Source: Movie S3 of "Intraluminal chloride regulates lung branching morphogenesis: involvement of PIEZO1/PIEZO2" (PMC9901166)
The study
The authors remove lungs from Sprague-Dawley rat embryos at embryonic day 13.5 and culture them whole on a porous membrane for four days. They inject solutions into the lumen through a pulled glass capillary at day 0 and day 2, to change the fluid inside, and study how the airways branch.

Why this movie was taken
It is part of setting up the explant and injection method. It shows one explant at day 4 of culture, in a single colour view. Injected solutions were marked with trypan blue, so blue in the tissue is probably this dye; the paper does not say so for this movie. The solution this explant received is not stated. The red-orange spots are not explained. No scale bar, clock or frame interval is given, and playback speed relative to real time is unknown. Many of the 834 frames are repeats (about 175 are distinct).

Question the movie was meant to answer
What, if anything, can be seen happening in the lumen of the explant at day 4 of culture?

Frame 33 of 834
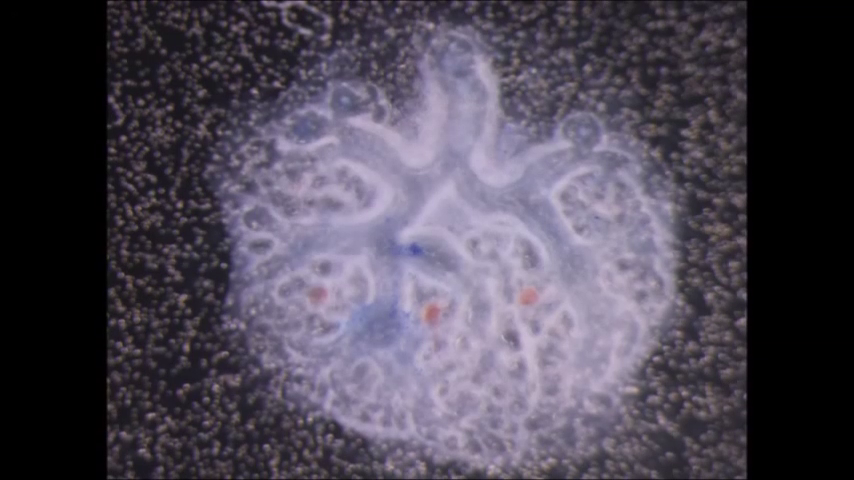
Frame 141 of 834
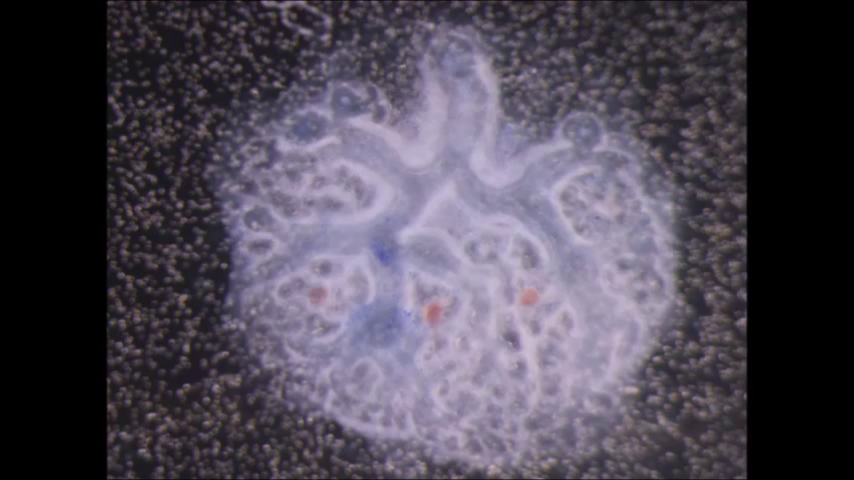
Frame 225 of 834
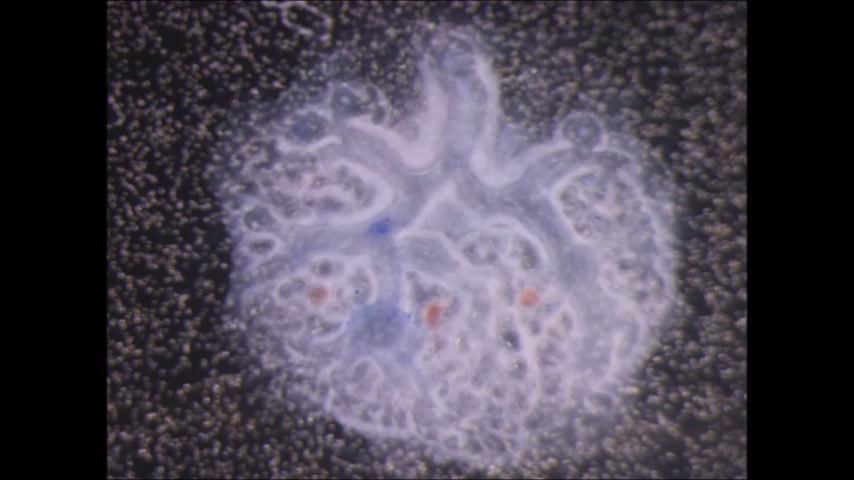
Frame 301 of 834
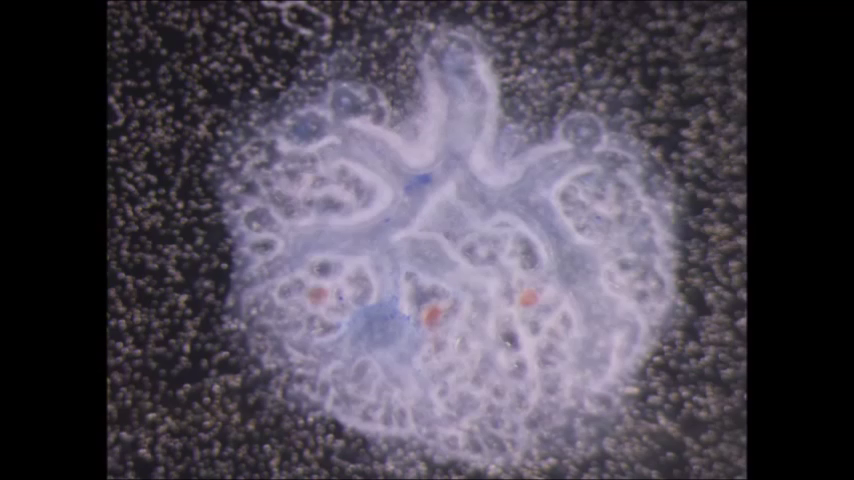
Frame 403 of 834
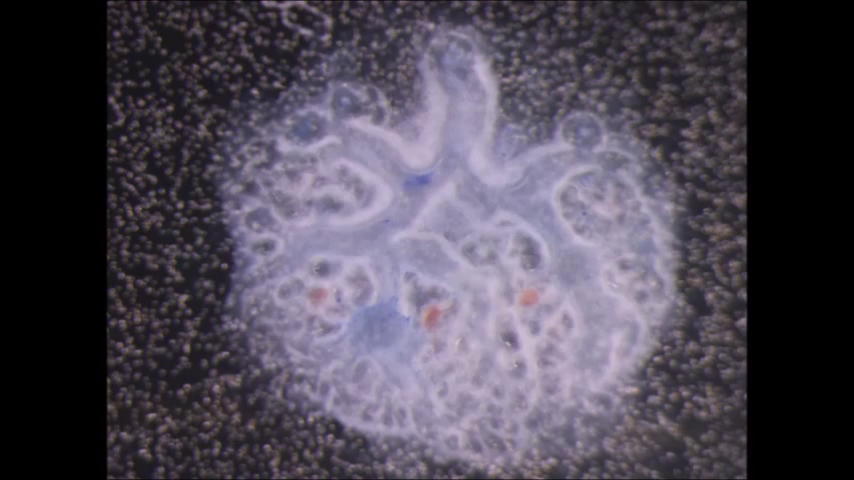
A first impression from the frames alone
One large out-and-back stroke of luminal contents, in step with airway narrowing and reopening. The frames show the dye clump leave the medial branch mouth (1-95), cross the junction (141-225), run up the main bronchus (238-301), stall below the carina (301-403) and return to the junction (404-831). Walls of the flanking airways close and reopen over the same period, while the trachea, red-orange spots and membrane stay in place. Spontaneous airway peristalsis is known in fetal lungs. Inference: after four days and probable luminal injections, this explant still contracts strongly enough to carry material across much of a lung, so injected fluid is probably actively redistributed rather than static.

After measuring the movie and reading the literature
Airway squeezing shuttles dye clump out and back
In one cultured embryonic rat lung, one clump of blue material travels from a side branch to near the windpipe fork and most of the way back while two airways beside its path narrow and partly reopen, which fits the spontaneous squeezing already known in fetal lungs.

The tests that would settle the cause here, blocking contraction, staining muscle or filming several timed cycles, cannot be run on this movie. What follows is one clump, in one explant, through one incomplete cycle.

Fetal airways are filled with liquid and squeezed by their own smooth muscle. In this day-4 explant a blue clump travels from the mouth of a medial branch to the junction, up the main bronchus, halts below the carina and comes back. Its path is about 126 px out and 102 px back, while the membrane stays within about 1 px. The file is not reversed or looped. The return is incomplete: the clump ends about 30 px from its start.

Of three dyed-side airways measured, two narrow: the medial branch by 21% and the lower stem by 22%, recovering 57% and 67% by the end. The lateral airway and the trachea change by only 3-4%. The walls lead, being half narrowed at frames 147 and 193, before the clump is half-way out at 251. They are narrowest around the stall and widen during the return.

The link between walls and clump is plausible but not proved. Clump position and calibre correlate at -0.84 and -0.90, yet the nearly still lateral airway gives -0.52, and the nearly still trachea reaches -0.91 if the lag is left free. With one cycle, correlation is not specific; the size and order of the wall changes carry the argument.

The first reader missed that all three opposite-lung airways measured narrow later, upper first (half-point 333; mid and low about 460), and hardly reopen. The return begins near frame 409, when the stem is at its minimum and the opposite lung is narrowing, so reopening and a push from the other lung cannot be separated.

I infer spontaneous smooth-muscle contraction at about 0.85, partly on prior knowledge. The claim that injected fluid is actively redistributed is not shown: the large dye patch stays put, the clump remains within one lung, and the other two movies show only injections.

The source paper reports the movement as evidence of lung liquid, but none of its seven figures plots it. PMC4493131 already states, citing Schittny 2000, that debris moves with airway peristalsis and returns. This is a good example of a known process. Only the lag between the two lungs is left to follow up, and a sided pacemaker in rat lung has already been proposed by title.

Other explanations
(1) Drift, focus or splice: background within ~1 px, steady brightness, reversed-playback test negative; 0.01. (2) Cilia, settling or diffusion unrelated to walls: reversal along the same tube beside moving walls speaks against, but the correlations alone cannot exclude it; 0.06. (3) External pressure or handling: no capillary in view, and regions narrow in succession; 0.05. (4) Within the contraction explanation: return pushed by the opposite lung rather than by reopening of the dyed airways; onset (~409) falls within opposite-lung narrowing, but also at the stem minimum (407), and the fast return (600-720) fits dyed-airway widening; 0.3 as main cause. (5) Contraction provoked by injected potassium (about 704 mM in the chloride series, 5 mM in standard solution): solution unknown, untestable.

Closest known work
Nearest opened: PMC4493131 (passages), a model of airway peristalsis in embryonic mouse lung, which states, citing Schittny 2000, that suspended debris moves with peristalsis and returns to its original location, with slower elastic reverse flow. Same: out-and-back transport, slower return. Differs: here a day-4 rat explant, a dye clump, incomplete return, and a later narrowing of the opposite lung. PMC3840017 (passages opened): rhythmic occlusions in cultured mouse lung; its reference list names Schittny 2000, Jesudason 2005 (sided pacemaker region, rat) and Featherstone 2005 (calcium waves, rat). None of those three was opened; the sided-pacemaker title is a lead only. PMC9901166 is the source (passages opened). What is left as new: only the measured lag between the two lungs in one explant.

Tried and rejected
Optical-flow divergence: sign correct on a synthetic dilation, but in the movie it gave the medial branch as wider early (agreeing with wall tracking) while lumen brightness and the clump dominated it; not used. By eye I first read the medial branch as widening outward; wall tracking says narrowing. A check failed (memory). Free-lag correlation rejected as a test because the nearly still trachea reaches -0.91. Tracheal contraction: change within 4%, not claimed. Tracking of small blue specks was unreliable. Searches for left-right exchange found nothing; PMC4762034 is not in the open collection.

